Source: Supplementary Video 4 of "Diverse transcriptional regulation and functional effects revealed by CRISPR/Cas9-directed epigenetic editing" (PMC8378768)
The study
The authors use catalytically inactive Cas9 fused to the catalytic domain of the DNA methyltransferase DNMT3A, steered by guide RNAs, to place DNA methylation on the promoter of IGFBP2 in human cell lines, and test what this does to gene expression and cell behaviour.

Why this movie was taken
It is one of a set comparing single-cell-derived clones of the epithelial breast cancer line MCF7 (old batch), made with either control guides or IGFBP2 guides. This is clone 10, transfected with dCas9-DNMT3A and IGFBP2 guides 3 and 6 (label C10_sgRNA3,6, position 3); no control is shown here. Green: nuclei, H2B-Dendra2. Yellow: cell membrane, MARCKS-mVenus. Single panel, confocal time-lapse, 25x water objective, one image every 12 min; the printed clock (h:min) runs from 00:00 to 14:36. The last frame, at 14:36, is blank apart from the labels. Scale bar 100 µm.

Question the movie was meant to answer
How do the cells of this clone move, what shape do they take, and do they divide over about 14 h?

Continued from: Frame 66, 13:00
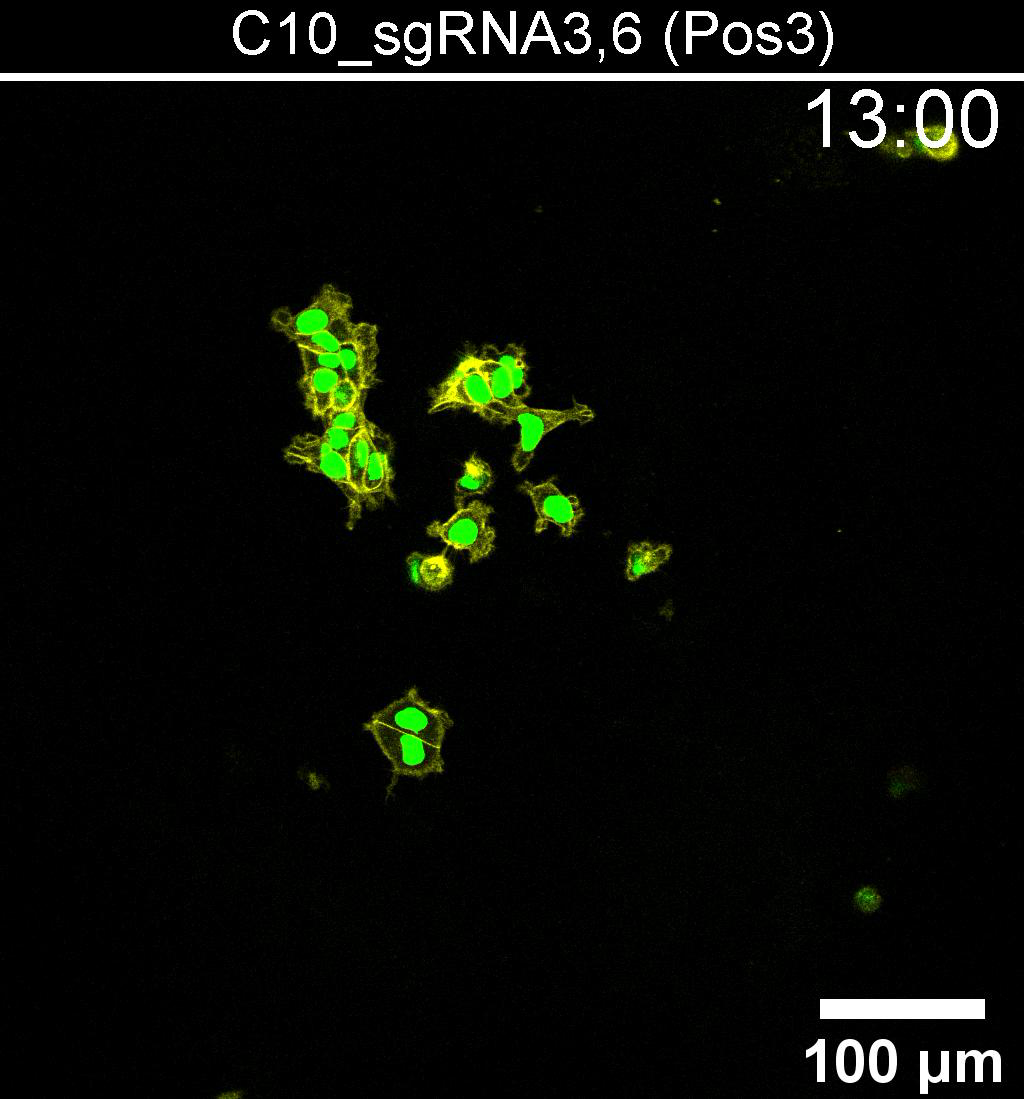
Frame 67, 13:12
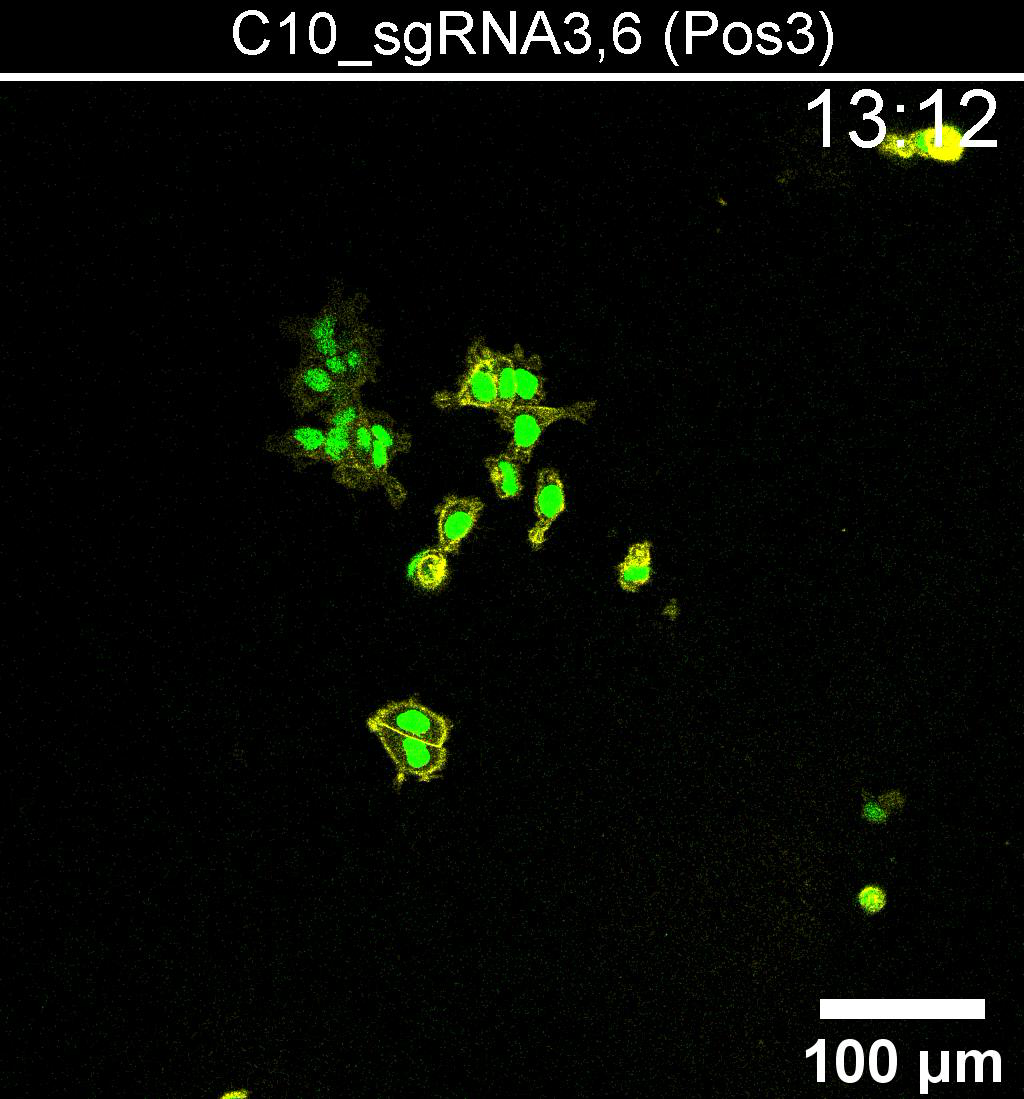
The upper-right group keeps its regained border cell. The cell lays a straight MARCKS-marked edge along the group, but that edge continues past the group to a free tip, so only part of it can be a shared junction and it does not show a stronger hold. The cell's nucleus relaxes from angular to oval, probably because tension on it has eased. The single cell that had just moved away turns back about 20 µm and stops beneath this border cell, its H2B now elongated, so its direction remains short-lived. Its neighbour draws in several corners and keeps one lower process.

The left file keeps spreading: in its lower half a nucleus appears to move about 20 µm toward the outer protrusion. H2B and MARCKS both dim there while distant cells brighten, which points to a focal tilt and not lost expression or death. That tilt may also exaggerate how narrow the cells look.

In the lower pair, the H2B crescent still hugs the MARCKS ring, whose interior stays filled with patchy MARCKS and only weak H2B, so engulfment or stacking remains likelier than a vacuole. The daughters stay paired, with no mitotic figure.

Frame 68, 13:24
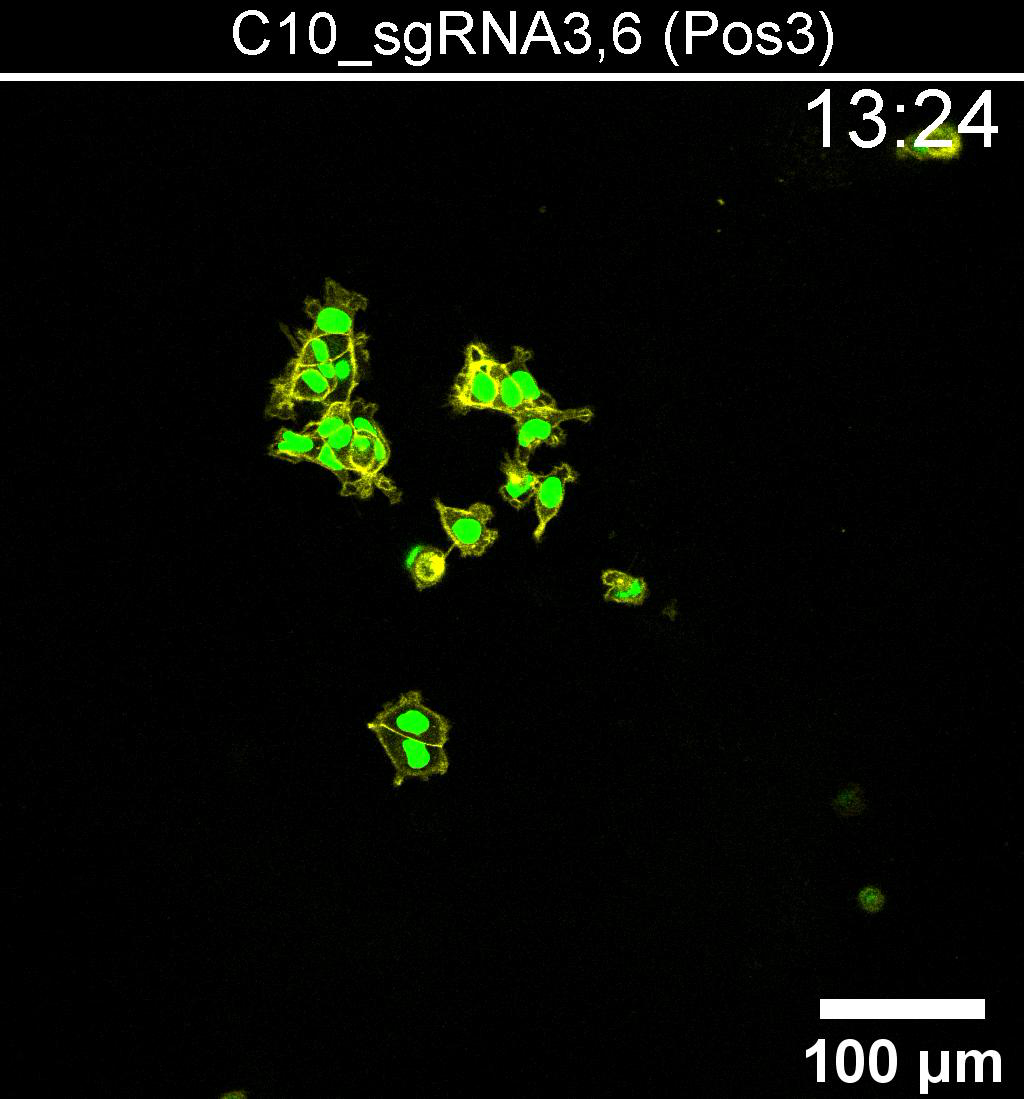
The left file proves to be a tightly joined epithelial group: continuous MARCKS lines now separate its cells, and its nuclei are smooth again. Recovery within 12 min, as distant cells dim, supports a focal tilt over lost expression or death. Some of the respreading I described may therefore reflect seeing the thin basal sheets. The nucleus heading for the outer protrusion has still shifted about 10 µm farther out, so that movement looks real.

In the file's lower half, a MARCKS ring encloses dim, round H2B, with curved nuclei along its side. This could be a second cell-in-cell structure, or simply a cell stacked on its neighbours.

The lower pair's partner draws away, leaving a thin membrane thread to the ringed cell, probably under tension. Beneath the border cell, whose nucleus is now indented, the two single cells come into contact. The outermost cell moves about 13 µm with patchy H2B. The daughters stay paired, and no mitotic figure is clear.

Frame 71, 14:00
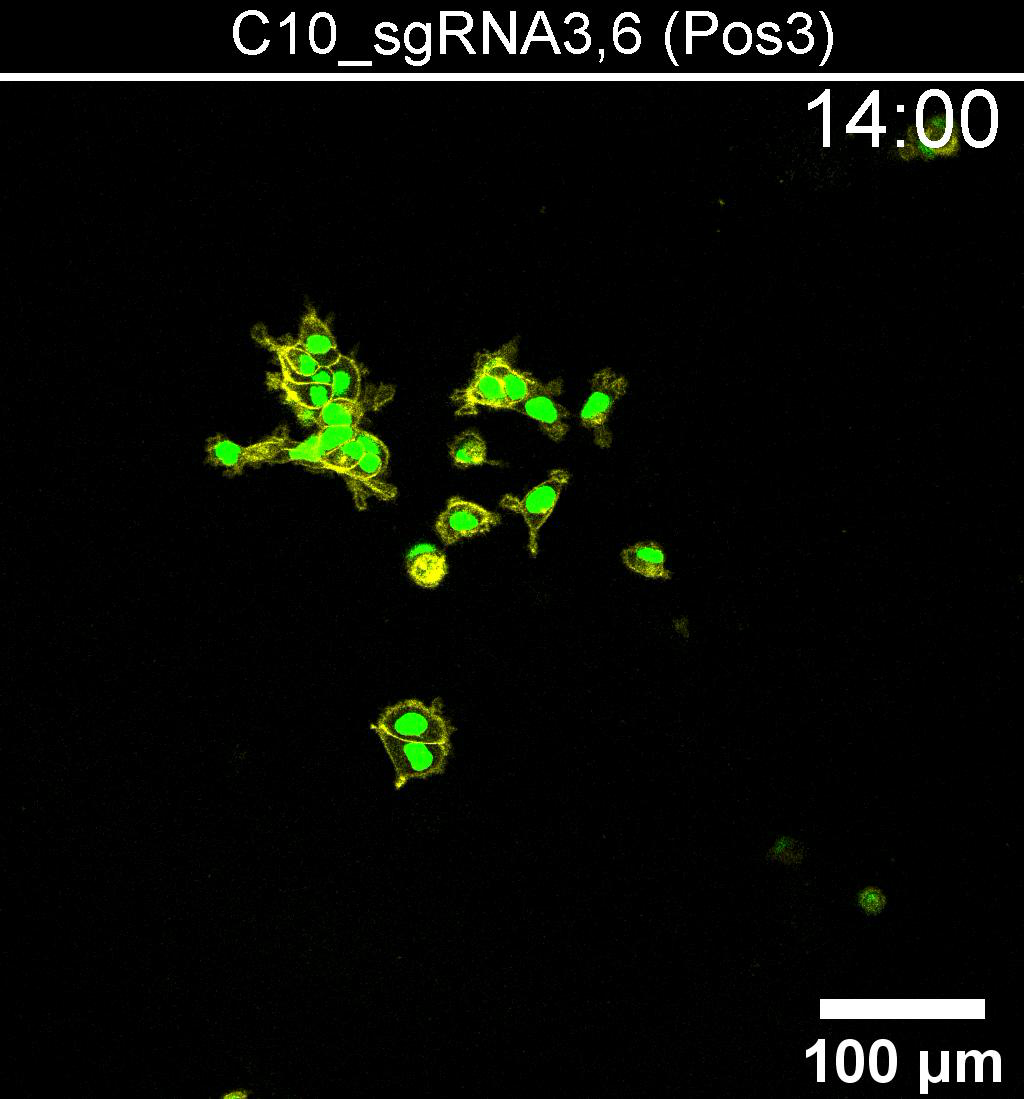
Cells on opposite sides of the former colony are pulling outward, and only one breaks free. The upper-right border cell moves about 40 µm, with the next nucleus shifting after it, and stands alone by 14:00, so the contact it regained at 13:00 lasted less than an hour. On the left file, the side cell's nucleus also advances about 40 µm, but a ruffled MARCKS-positive stalk still joins it to the group, probably because its rear contacts resist traction. Behind it the file compacts: its top nucleus slides about 18 µm inward and the two halves close up.

The touching single cells separate by 13:36, and one moves off about 35 µm. The lower pair's link is gone by 14:00. The ringed cell, now alone, keeps its bright H2B crescent outside the ring and no distinct nucleus inside, while the file's ring now shows ordinary nuclei side by side. That favours stacking in the file, but engulfment in the lone cell, which has no neighbour left to overlap it. The outermost cell's lobed H2B becomes a smooth oval again, arguing against fragmentation. The daughters stay paired, and I see no mitotic figure.

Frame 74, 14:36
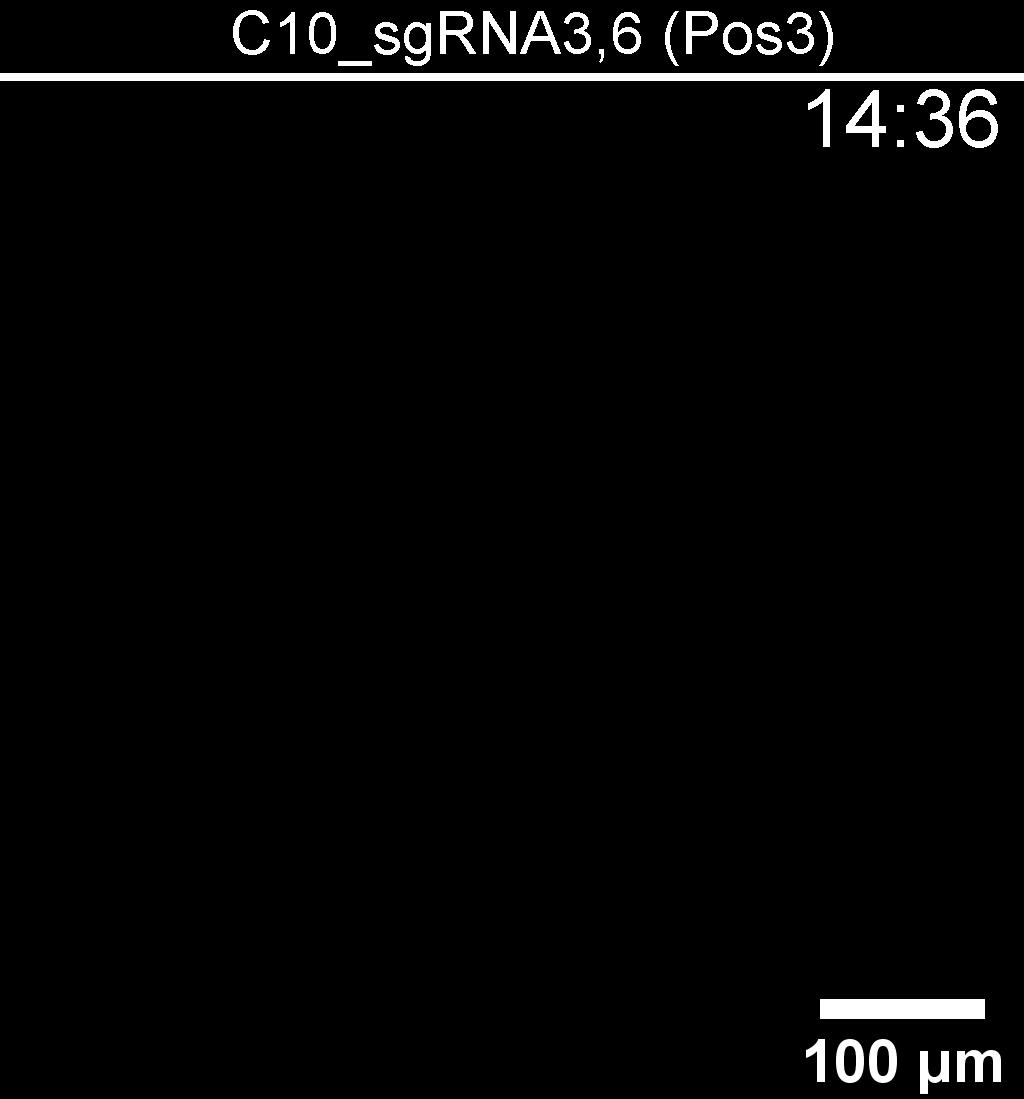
The upper-right group gains one cell while another stays out: the single cell beneath it climbs about 20 µm, touches by 14:12, and by 14:24 lies elongated against a compact, rounded cluster. Cadherin adhesion and junctional contraction probably draw them together; the movie ends too soon to show whether this contact outlasts its earlier ones. The freed border cell instead stretches into a spindle, its nucleus drawn out along the same axis.

On the left file, a second nucleus moves about 10 µm into the stalk base by 14:12. By 14:24 the side cell's link has shrunk to a narrow tail, perhaps broken. The ringed cell keeps a bright H2B crescent against a smooth, round MARCKS ring whose contents show no distinct nucleus. An engulfed cell whose chromatin is being lost is now the likeliest reading, though one focal plane cannot prove enclosure.

The blank 14:36 frame says nothing about the cells. Across the recording, contacts repeatedly broke and re-formed as cells switched shape and direction. I saw one clear division, whose daughters stayed paired. Without a control, none of this can be assigned to IGFBP2 editing.

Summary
These MCF7 cells behave as an epithelium whose cohesion is repeatedly tested. Border cells push out protrusions and pull on their neighbours, and contacts probably fail when traction exceeds junction strength, then re-form on touching. Actin, myosin and cadherins were not imaged, so this mechanism is inferred. At 00:00 about two dozen cells form one island. A pair leaves by 02:12 and splits by 03:48, its leader's nucleus then travelling about 55 µm in an hour. The colony's waist thins from about 50 µm at 02:48 until its two clusters separate by 05:12; they reconnect by 05:48, part at 08:24, and break along several seams by 10:00. Cells then trade between small groups: the left-hand cells join into a file by 11:36, while border and single cells keep leaving, touching and sometimes rejoining until 14:24, the last usable frame. Below the colony, one cell already rounded at 00:00 divides by 00:36, and its daughters flatten and stay paired throughout.

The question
The movie answers this partly. Movement is clear: cells make short runs, often turn back, and exchange neighbours, so the island disperses into groups and single cells (compare 00:00, 04:36, 10:00 and 13:00). Shape is also clear: grouped cells keep bright MARCKS-marked contacts, while single cells alternate between rounded, tailed and multipolar, with one spindle at 14:24. Division is less certain: I saw one (00:24–01:12) and no clear mitotic figure in the colony, but 12-min intervals, one focal plane and overlapping nuclei could hide others. One field over about 14 h cannot give a division rate. The companion movies do not settle the cause. By 14:24 the largest piece here holds just under half of the central colony's area. The control-guide colony (clone 1) stays in one piece, but of two other clones with guides 3 and 6, clone 2 breaks up (largest piece about 40%) and clone 5 stays mostly together (about 90%). With one field each, dispersal cannot be assigned to IGFBP2 editing.

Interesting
First, a stalk probably tore off an H2B-free fragment (04:36) that kept ruffling and moved about 30 µm by 05:48. It could be a self-organizing cytoplast. I am moderately sure, since a nucleus could lie out of focus. Z-stacks with a DNA dye and actin reporter would test this.

Second, a lower cell carries a MARCKS ring from about 09:00, with a nucleus flattened beside it from 09:24, lost from view at times but a lasting crescent by 13:00–14:24. H2B inside falls to about a third between 10:24 and 14:24, while MARCKS stays. This resembles entosis, which adherent MCF7 cells show with crescent host nuclei and usually inner-cell degradation (PMC5624876). Confidence is moderate: other rings here proved to be ordinary neighbours, and one focal plane cannot show enclosure. Z-stacks of mixed, differently labelled cells, with and without ROCK inhibition, would separate entosis from stacking.

Third, the daughters keep a straight shared border (13:00) while colony contacts turn over. The persistence is clear, but its cause is not: low pulling from neighbours, recent division or cell variation could explain it. Track many isolated sister and non-sister pairs with tagged E-cadherin and traction-force microscopy, in control and edited clones.

